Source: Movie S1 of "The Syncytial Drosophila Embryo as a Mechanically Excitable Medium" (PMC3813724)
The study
The authors film living early Drosophila embryos during the syncytial stage, when nuclei share one cytoplasm without cell membranes between them. They track the position, shape and orientation of the DNA in each nucleus by image analysis and compare the measurements with theoretical models of how nuclei might influence each other.

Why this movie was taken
It is the raw recording of one embryo from the first of two data sets. Embryos carry His-GFP (ubi-H2A-GFP insertion on the third chromosome), which labels histones, so bright spots are nuclear DNA/chromosomes. No treatment; dechorionated, under halocarbon oil, at room temperature. Single panel, greyscale, laser scanning confocal, whole embryo outline in view. One image per 15 s, played at 5 frames per second (75 times real speed); 317 frames, so about 79 min. No clock or scale bar is visible in the two frames supplied; frame size in micrometres and which end is anterior are not available.

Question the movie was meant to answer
How do the shape, number, spacing and position of the labelled nuclei change over time, and how does the timing of these changes compare between different parts of the embryo?

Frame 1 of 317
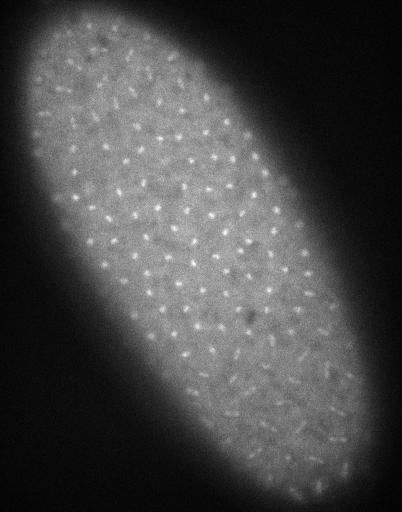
This is a syncytial Drosophila embryo: more than a hundred nuclei are visible just under the surface, sharing one cytoplasm without membranes between them. Each nucleus is organised by its own centrosomes, microtubules and actin cap. From other work, maternally loaded proteins drive rapid S-phase and mitosis cycles with almost no gap phases, and Cdk1 activity, coupled through the shared cytoplasm, makes mitosis sweep across the embryo as waves. His-GFP marks the chromatin, so spot shape reports mitotic stage; the diffuse haze is probably mostly unincorporated histone, plus some yolk autofluorescence. The recording asks how division timing varies along the embryo, and how nuclei rearrange as their number rises.

The embryo is already in mitosis, but not in unison. Nuclei across the middle hold their chromosomes in compact, bright clumps, probably metaphase plates. Toward both ends the chromatin is fainter and drawn into rods or close pairs, as expected when sister chromatids separate in anaphase. Both ends therefore seem ahead of the middle, consistent with waves travelling inward from the two poles, although a single frame cannot show movement. The wide spacing suggests an early cortical division, perhaps cycle 10, but with no scale bar that is a guess.

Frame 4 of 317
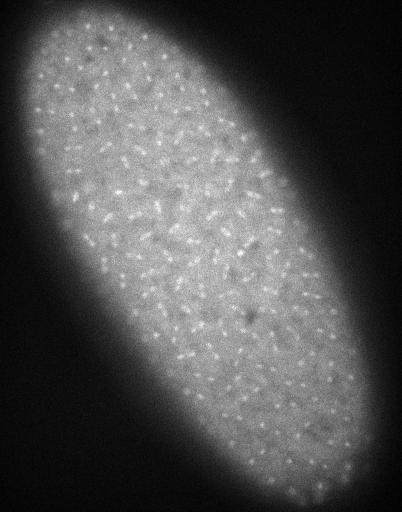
Anaphase has now swept through the middle of the embryo, which supports the two inward-moving waves inferred earlier. Over 45 s the chromatin of central nuclei changes from compact plates to rods and then double spots. Nuclei nearer each end split first, and those in the centre, slightly toward the broader-looking upper end, split last; a few there are still compact. Each nucleus takes only about 15 to 30 s to go from plate to visible separation, so the order reflects when each one is triggered.

The trigger is probably APC/C activation, which leads to securin and cyclin B destruction and lets separase cut cohesin, following the order in which Cdk1 rose earlier. Spindles then pull and push the sister chromatids apart along varied directions in the surface plane. At both ends the sisters are already well-separated small dots, probably in telophase, so nuclear density there has roughly doubled. The dots have not yet visibly swollen into interphase nuclei.

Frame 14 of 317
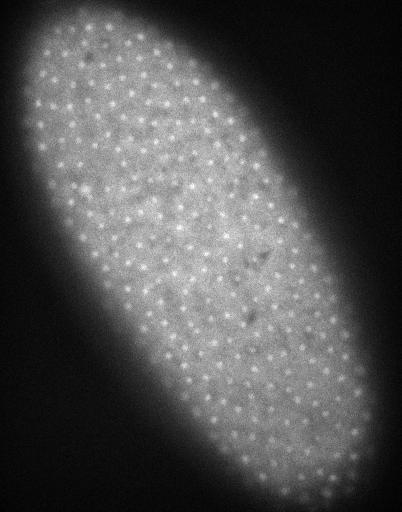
The embryo has finished this mitosis and entered the next interphase, with about twice as many nuclei sharing the surface. The last central nuclei separate their chromatids within about 30 to 45 s of the previous frame, completing the inward sweep. Over the remaining time the paired dots lose their obvious partners and become rounder, slightly larger and brighter single spots. This fits nuclear envelopes re-forming and importing histone as chromatin decondenses; in other work, S phase starts almost immediately.

The daughters do more than space themselves locally. For a little over a minute the sheet on each side of the late-dividing middle moves toward its own pole, by roughly two-thirds of a spacing, and by this frame upper nuclei are already coming back. Elongating central spindles probably push outward and asters pass the push along. In other work such "yo-yo" movement follows mitosis, and its return needs the actin nucleator Dia (PMC8627554).

Near one flank, mid-upper embryo, an unusually large bright clump persists from about 75 s onward. It may be a failed separation or two colliding nuclei; overlap in projection is also possible.

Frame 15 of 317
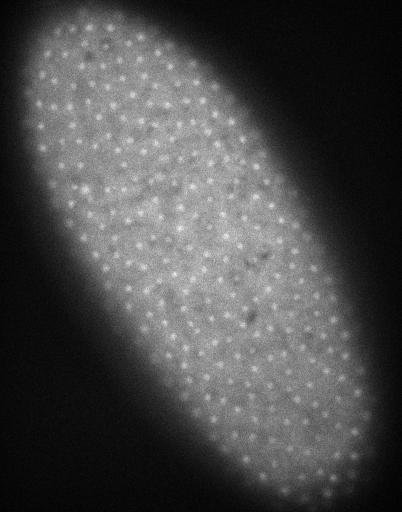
The embryo stays in early interphase, and over these 15 s its chromatin hardly changes while its upper nuclei keep returning from their post-mitotic excursion. Nearly every nucleus can be matched to itself in the previous frame and none divides or vanishes. Those in the upper half shift together toward the middle by somewhat under a tenth of a spacing; those in the lower half are almost still. Neighbours keep their places, so the asters and actin cortex probably couple them into a sheet without pinning it to the embryo. The outward, spindle-driven part of the rearrangement is over, and the slower recoil is under way.

Some central nuclei look slightly broader and softer, as expected if chromatin is still decondensing and envelopes are importing histone, but the difference is close to the frame-to-frame noise. DNA replication is probably under way, though His-GFP does not report it directly.

The large bright clump near the flank is still there and has not resolved into two nuclei, which makes a passing overlap a little less likely but does not separate failed division from collision.

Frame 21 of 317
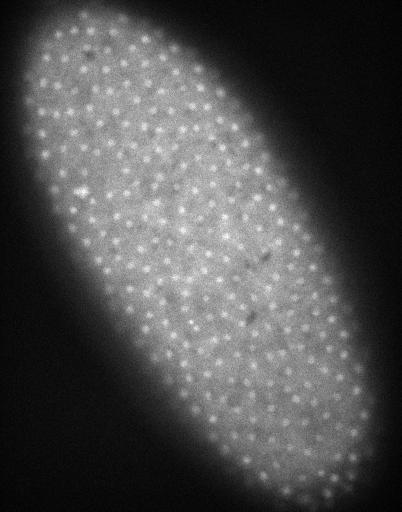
The embryo remains in interphase, and its nuclei are both growing and being carried as a sheet. Over 90 s nuclei at the upper end move toward the middle, by up to about half a nuclear spacing. The shift fades near mid-embryo, and nuclei in the lower half move about a tenth of a spacing the opposite way, also toward the middle. The embryo outline stays put while extra nuclei come into view around the upper pole, so this is a flow along the surface, not stage drift. It is the continued return of nuclei that were pushed poleward as the middle divided. Neighbours largely keep their places, which suggests that asters and cortex couple them; elastic recoil of that network or actin-driven cortical flow could pull them back.

Most chromatin spots become rounder, broader and clearer, consistent with decondensation and continued histone import.

Near the flank, a small neighbouring spot gradually joins the large clump, making an elongated mass. This favours colliding or aggregating nuclei over a single failed division, although actual fusion is not shown.

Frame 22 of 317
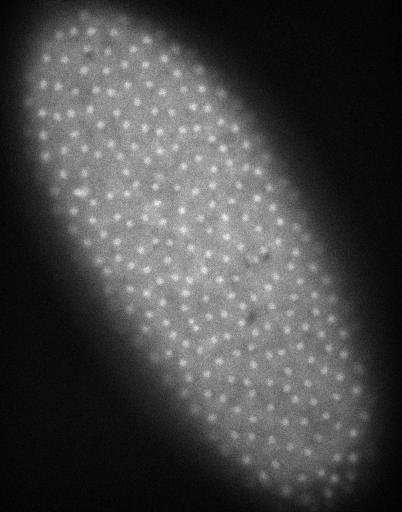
The embryo remains in interphase, and the surface flow continues slowly. Over these 15 s nuclei in the upper part creep a little further toward the middle, by about a tenth of a spacing or less, and those in the lower half creep a similar or smaller distance the other way, also toward the middle. For the upper half that is roughly the average pace of the previous 90 s. Neighbours keep their places, which still fits nuclei coupled through their asters and the cortex and carried together. No nucleus divides or visibly condenses its chromatin, so S phase is probably still running.

Central nuclei abruptly look clearer while those around the rim do not. This centre-to-rim pattern is better explained by a focus change on the curved surface than by a sudden change in histone content, and it could also exaggerate the inward creep in this one interval.

The clump near the flank persists as an elongated mass and dims somewhat, probably for the same reason, leaving its origin unresolved.

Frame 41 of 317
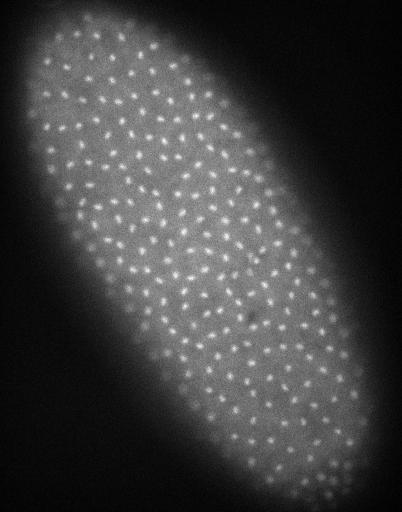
The embryo has left interphase and entered its next mitosis, again from both ends inward. For about two minutes nuclei grow larger and brighter, consistent with histone import and DNA replication. From about 3 min, nuclei at both ends shrink into short, bright rods; those in the middle follow about 90 s later. The rods are probably metaphase plates seen edge-on, so spindles lie in the surface plane at varied angles. Cdk1 activation spreading through the shared cytoplasm, perhaps started earlier near the poles, probably sets this order. No sister chromatids have clearly separated, so number is unchanged. Central plates are back about 10 min after the last set, which fits cycle 10 or 11.

Upper nuclei drift about half a spacing further toward the middle, pause through late interphase, then creep again by a quarter to a third of a spacing as they condense, while lower nuclei creep a smaller distance inward too. The first drift ends the post-mitotic return; the second may be tied to mitotic entry.

The flank clump fades within about 90 s, leaving one ordinary-looking nucleus there; part of it may have sunk inward. Crowded nuclei at the lower tip may be pole buds, making that end posterior.

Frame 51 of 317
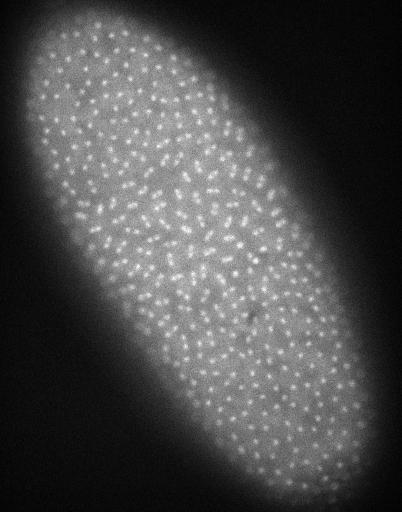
The embryo has carried anaphase through almost every visible nucleus, again as two fronts running from the ends inward. Sisters first separate at the lower end about 45 s in, with the upper end level or just behind. The fronts meet slightly above mid-embryo roughly 90 s later. Condensation reached the middle with a similar delay, and each region spends about 2.5 min between becoming a plate and splitting, which fits APC/C-driven cohesin cleavage following Cdk1 after a fixed time. The second wave would then replay the first.

Central nuclei hold their plates and positions for about two minutes, then split within about 30 s. They are now close pairs at varied angles, while the end daughters have already spread into regular arrays, nearly doubling local density. Behind each front the end nuclei have also begun moving back toward their own poles, by up to about half a spacing, so the inward creep has reversed as it did at the last division.

A few compact spots near the centre lack clear partners and may be late or failing. The crowded lower-tip nuclei, possible pole buds, are less distinct, perhaps displaced around the pole or out of focus.

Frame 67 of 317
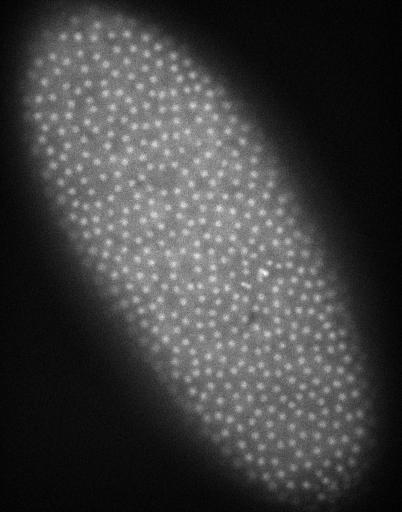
The embryo has finished this second mitosis and returned to interphase, with roughly doubled nuclear density, and its nuclear sheet has swung outward and partly back. Within about 45 s the central sister pairs separate into small dots spread among their neighbours. For about 1.5 min, while the late-dividing centre extends its spindles, nuclei in both halves rush toward their own poles by more than one spacing. They then reverse, and by this frame upper nuclei have returned about one spacing and lower ones about half. Spindle elongation spreading through coupled asters probably drives the outward stroke, and recoil or actin-driven movement the return.

Over the next three minutes the dots become broader and rounder, as expected if envelopes re-form and chromatin decondenses and imports histone. S phase is probably under way.

A bright cluster just below mid-embryo rides this movement toward the lower end by about a nuclear spacing, while a dark surface mark nearby stays put. The cluster never rounds up, and beside it a short, bright rod persists among interphase nuclei. Some compact spots flagged earlier were therefore probably failing nuclei, with chromatin that did not segregate or decondense. In other work defective nuclei leave the surface for the interior (PMC3616919); none has visibly left yet.

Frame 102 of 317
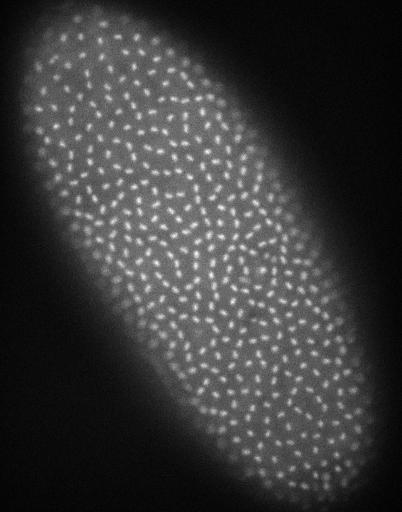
The embryo has gone through a longer interphase and entered a third mitosis. For almost six minutes nuclei broaden and brighten while the haze between them falls, as expected if replicating nuclei draw histone from the shared pool. Between about 6 and 7 min both ends condense into short rods, and within another 90 s the middle follows, so Cdk1 activation probably again spread inward. Nuclei are now mostly in metaphase, plates edge-on at varied angles, with no clear anaphase and no rise in number.

Central plates return about 15 min after the previous set, against roughly 10 min before. In other work, Chk1 signalling and slower replication lengthen these later cycles.

Nuclei in both halves finish returning toward the middle, by about half a spacing or more in the first two minutes or so, hold position, then creep slightly inward again as they condense. The middle ends up more crowded than the ends, so the sheet settles with a density gradient instead of evening out.

The failing cluster shrinks and then, as its neighbours condense, gives way to dim, soft spots, probably sinking below focus.

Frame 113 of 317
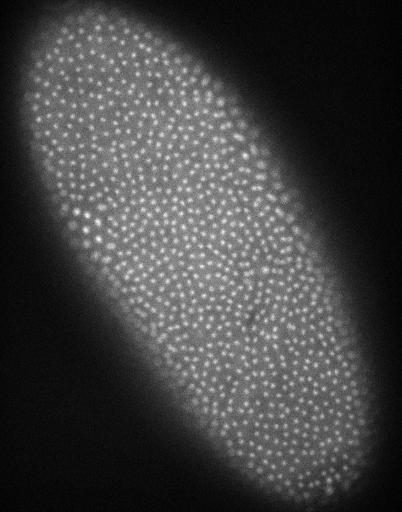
The embryo now drives its third anaphase inward from both ends, separating sisters in almost every visible nucleus within 165 s. The first pairs part at one margin of the upper end about 15 s in, and in a patch just inside the lower tip 15 s later, so the two ends are nearly level. Central plates wait unchanged until the fronts close near mid-embryo around 135 s. Each nucleus splits within 15 to 30 s, so the delay again probably lies in when APC/C activates.

The fronts are not straight bands: plates along both flanks outlast those on the midline, and a handful of bright, compact nuclei on one mid-upper flank still have not divided. Cdk1 probably rose last there, although I cannot see the hidden side.

Daughters already form small, regularly spaced dots, so local density has roughly doubled. Behind each front the end nuclei are again being pushed toward their own poles, so far by about half a spacing, probably as spindles elongate in the zones still dividing.

Central anaphases are now about 15 min apart, after almost 12 min before. This lengthening would fit cycle 12 ending here, though that remains a guess.

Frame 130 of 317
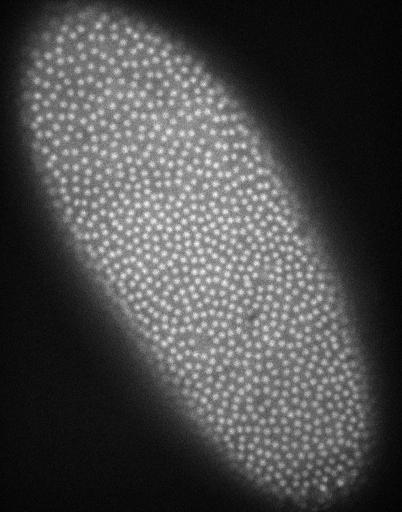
The embryo completes this division and enters another interphase, with roughly twice as many nuclei as before it, and its nuclear sheet again swings out and back. Within about 45 s the late, bright nuclei on the mid-upper flank have given way to small daughter-like dots, so they were delayed rather than failing.

For about 1.5 min nuclei in both halves keep moving toward their own poles, by most of a spacing in the upper half and more in the lower. They then reverse together and by this frame have come back toward the middle by about one spacing in the upper half and somewhat less in the lower. Late central spindles probably push outward; asters and actin caps, which hold neighbours apart, probably carry the recoil.

Chromatin decondenses in the same order as it split. By about 1.5 to 2 min, nuclei at both ends are already broader and softer, while central and late-flank nuclei remain small dots. By about 3 min most of the middle has followed. Each region probably runs a similar timetable of Cdk1 inactivation, envelope re-formation and histone import. Replication is probably starting. The middle remains more tightly packed than the upper end.

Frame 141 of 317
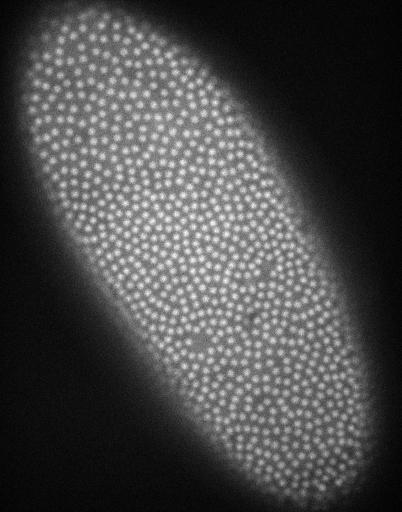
The embryo stays in interphase, with nuclei enlarging while their number and neighbourhoods hold. Over about 2.75 min chromatin spots become broader, rounder and clearer against the shared cytoplasm, as expected if decondensing chromatin fills re-formed envelopes that keep importing histone. The middle and late-flank nuclei, still small dots earlier, now look much like the ends, so the mitotic delay is harder to read. That does not show the clocks have realigned: swelling probably just slows. Replication is probably under way.

The return toward the middle dies away within about a minute, carrying nuclei a last tenth to fifth of a spacing. After that they barely move, and the middle remains denser than the upper end, which fits asters and actin caps restraining neighbours.

Two small nucleus-free patches below mid-embryo become more obvious, besides a fixed dark surface mark. One lies close to where the failing cluster dimmed; at the other, a dim, soft body lay among the last metaphase plates. Both suggest that failing nuclei sank. Neighbours do not close the gaps here, so any repulsion between nuclei is too short-ranged, or too balanced by cortical anchoring, to refill them in this time.

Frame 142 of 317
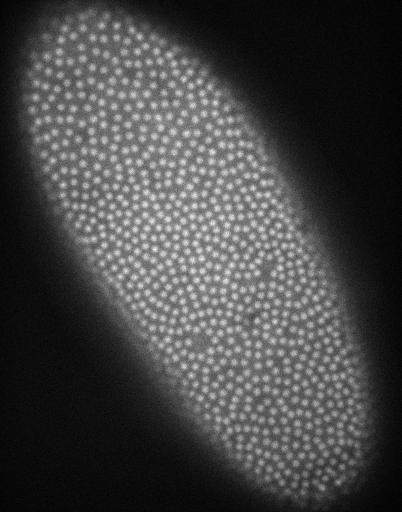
The embryo remains in interphase, and over these 15 s its nuclei do not visibly change. Nearly every nucleus can be matched to itself, with shifts far below the nuclear spacing and no shared drift. Chromatin spots stay round and soft-edged at the ends, in the middle and on the late flank. No nucleus divides, and no region shows rods that would mark Cdk1 rising again. Small brightness differences are within frame-to-frame noise.

This quiet is expected about 8 to 9 min after the last anaphases. In the previous cycle each region condensed only about 12 min after its own, and interphase probably lengthens again now as replication slows and Chk1 delays Cdk1. Replication is probably continuing, unseen by His-GFP.

The nucleus-free patches persist and the middle stays denser than the upper end, so asters and actin caps probably still hold the array nearly static.

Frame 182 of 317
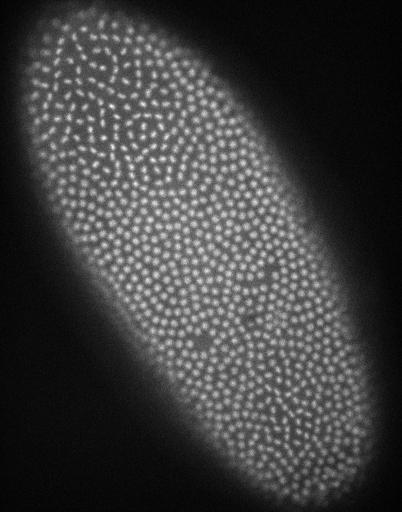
The embryo has run its longest interphase yet and is now entering a fourth mitosis, from two unequal starting regions. For more than 8 min nuclei slowly broaden, in number and neighbourhoods unchanged, as expected during prolonged replication. Within the last 1.75 min most upper-end nuclei condense into bright rods, probably metaphase plates, while only a small patch near the lower end begins to do so. The middle remains round, and no sisters have clearly separated.

Upper-end plates appear roughly 19 min after that end's previous anaphase, which fits cycle 13. Chk1 probably slows Cdk1 activation. At the last division the two ends were nearly level, so the upper end's lead is new. Its sparser nuclei might titrate replication factors less, but they were already sparser then, so density alone does not explain it.

Both regions lie inside the visible margin: nuclei on the nearby upper flank and around the lower tip are still rounder, so the fronts spread sideways and poleward as well as inward. Only a few nuclei separate rods from round nuclei, as expected if Cdk1 activates locally as a switch. As they condense, upper nuclei edge about a third of a spacing away from the middle. The nucleus-free gaps persist.

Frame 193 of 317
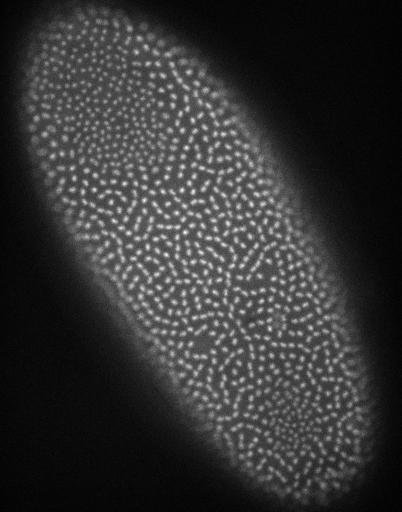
The embryo completes chromosome condensation, then begins its fourth anaphase where condensation began. From both starting regions rods spread inward, meeting along the middle within about 60 to 75 s; nuclei on both flanks stay round longest, condensing by about 105 s. Cdk1 activation has therefore probably crossed the whole visible surface.

Sisters first part at the upper end about 2 min in, and within another 30 s a broad patch there holds small, dimmer dots, as expected when each daughter carries half the chromatin. The lower patch begins splitting about 30 to 45 s behind the upper, while margin and central nuclei still hold plates. Both regions split about 2.5 min after condensing, so the order of condensation is repeating. This supports APC/C firing a roughly fixed time after Cdk1 rises, as a delayed echo rather than a separate signal.

Upper-end anaphases are now about 21 min apart, against about 15 min for the last cycle, again fitting cycle 13. Metaphase nuclei barely move, so only spindle elongation in dividing patches reshapes the array.

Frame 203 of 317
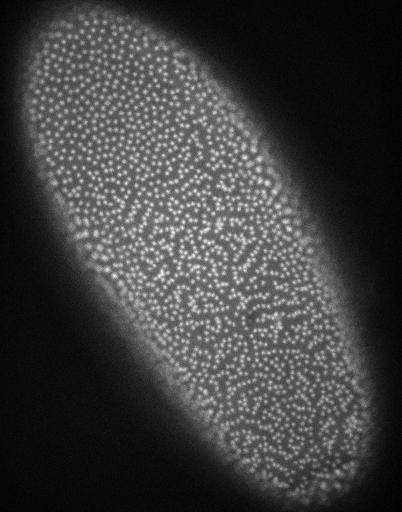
The embryo completes its fourth anaphase across nearly all of the visible surface, apparently doubling its nuclei again. Fronts from both starting regions expand and meet along the midline within about a minute, leaving plates on both flanks. These shrink to strips and mostly split over the next 75 s or so, while a few bright, compact nuclei remain at the mid-upper rim and lower tip. This is the order of condensation, midline before flanks, which strengthens the case that APC/C follows Cdk1 with a similar delay everywhere.

Upper-end daughters already form rounder, brighter dots in a regular array, as expected as envelopes re-form. Central daughters remain irregularly clustered, probably because their spindles and asters have had less time to space them. The upper half of the sheet is also moving toward its pole, by more than half a spacing so far, probably pushed by the later-dividing middle.

The larger nucleus-free gap below mid-embryo can no longer be told apart from the openings between clustered daughters, so this frame does not show whether it has closed. If this was mitosis 13, the long interphase 14 should follow.

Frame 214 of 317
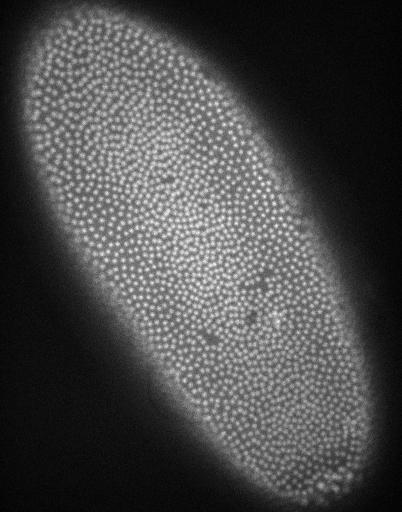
The embryo finishes its fourth mitosis and enters the next interphase, probably 14, with its late-dividing flanks squeezing nuclei onto the midline. As late plates on both flanks split over about 1.5 to 2 min, nuclei on either side move inward by about one and a half spacings, and the midline becomes about a third more crowded although its own divisions are over. Elongating flank spindles probably supply this push. The upper half meanwhile moves a little further toward its pole and starts back. Earlier divisions shifted nuclei mainly along the embryo, so the direction seems to follow where division finishes last.

Irregular central daughters spread into an even array within about 60 to 90 s, probably as asters take over from spindles in holding neighbours apart. Midline and end nuclei become broader and softer while those near the flanks stay small and compact, so envelope re-formation and decondensation probably inherit the mitotic delay.

The nucleus-free patches below mid-embryo reappear as the array settles, beside the fixed dark mark. Failed nuclei may have sunk there, though none is seen leaving.

Large, bright clumps at the lower tip remain unlike their neighbours, supporting pole cells, which in other work cellularize early, around cycle 10 (PMC9812407).

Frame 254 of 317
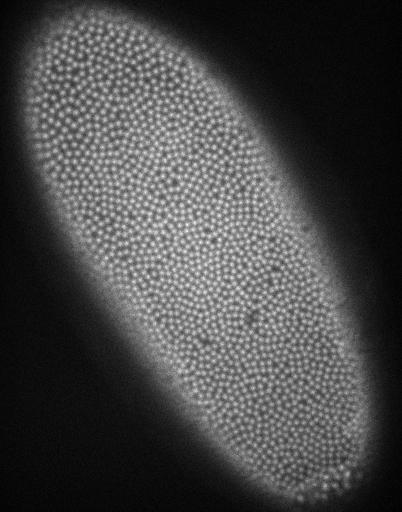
The embryo spends these 10 minutes in interphase, first erasing the mitotic delay and then relaxing its crowded midline. Within about 1.75 min the small, compact flank nuclei swell to resemble midline ones, as expected if they complete envelope re-formation and histone import later. Nuclei then remain round, with haze between them slowly falling, and none visibly condenses or divides.

Nuclei on both sides of the midline move back toward their flanks by about one spacing, most of it in the first 5 min, recovering roughly half of the earlier squeeze. The upper and middle sheet also shifts somewhat less than a spacing toward the lower end. Crowded nuclei probably push outward through their asters and actin caps as the late flank spindles disassemble. The upper end stays sparser.

As the sheet relaxes, the nucleus-free patch on one side of the midline shrinks to little more than an ordinary opening between nuclei; only the fixed dark mark keeps its size. A bright cluster beside the mark fades, probably sinking as defective nuclei. The tip clumps remain distinct, supporting pole cells.

The upper end is only about 15 to 16 min past anaphase; at that point last cycle it had not condensed either, so cycle 14 remains unproven.

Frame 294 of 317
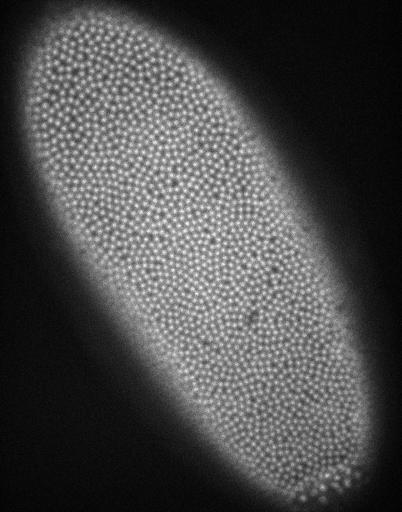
The embryo stays in interphase for another 10 minutes, and this lack of division is now informative. The upper end is almost 26 min past its last anaphase; after the previous one it condensed at about 19 min and divided again at about 21. No region shows rods or separating sisters, so cycle 14 is now much better supported than in my last note. In other work, inactivation and destruction of the Cdc25 Twine at this stage stops the fast synchronous divisions (PMC7162543), while zygotic transcription rises and membranes enclose the nuclei. His-GFP does not report those steps.

Nuclei stay round and largely keep their neighbours, with no sustained flow, so the relaxation is over. The former nucleus-free patches below mid-embryo are now no wider than ordinary openings between nuclei, appearing as single-nucleus-sized dark spots; the one larger dark place left is the fixed surface mark. The upper end stays sparser. Asters and cortical actin, perhaps with growing membranes, probably restrain the array. The bright tip clumps stay distinct without clear division, consistent with pole cells.

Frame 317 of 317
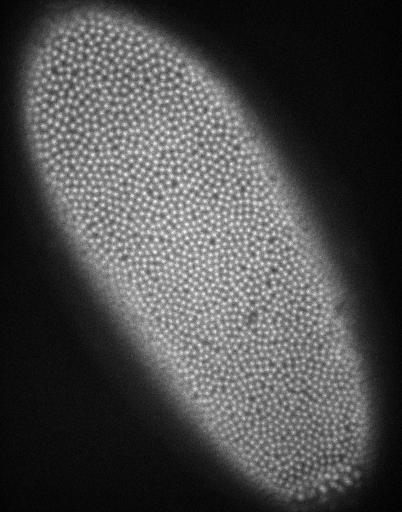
The embryo stays in the same long interphase to the end of the recording, so its synchronous divisions have probably stopped. The upper end is now about 31 min past its last anaphase, roughly 10 min beyond the previous interval between anaphases, yet no region shows rods or separating sisters. This further strengthens the cycle 14 reading, with Cdk1 probably held inhibited while nuclei are enclosed by membranes, which His-GFP cannot show.

Nuclei remain round and nearly static, moving by about a fifth of a spacing or less in almost six minutes. Small dark spots where the nucleus-free patches had been stay about one nucleus wide and keep their neighbours, and small shifts near the upper end do not amount to a sustained flow. The array therefore seems mechanically settled, probably by cortical actin, microtubules and growing membranes, with the sparser upper end retained.

The bright tip clumps rearrange slightly, and the outermost fades from view. Loosely attached pole cells could do this, though some may simply leave focus; no division is evident.

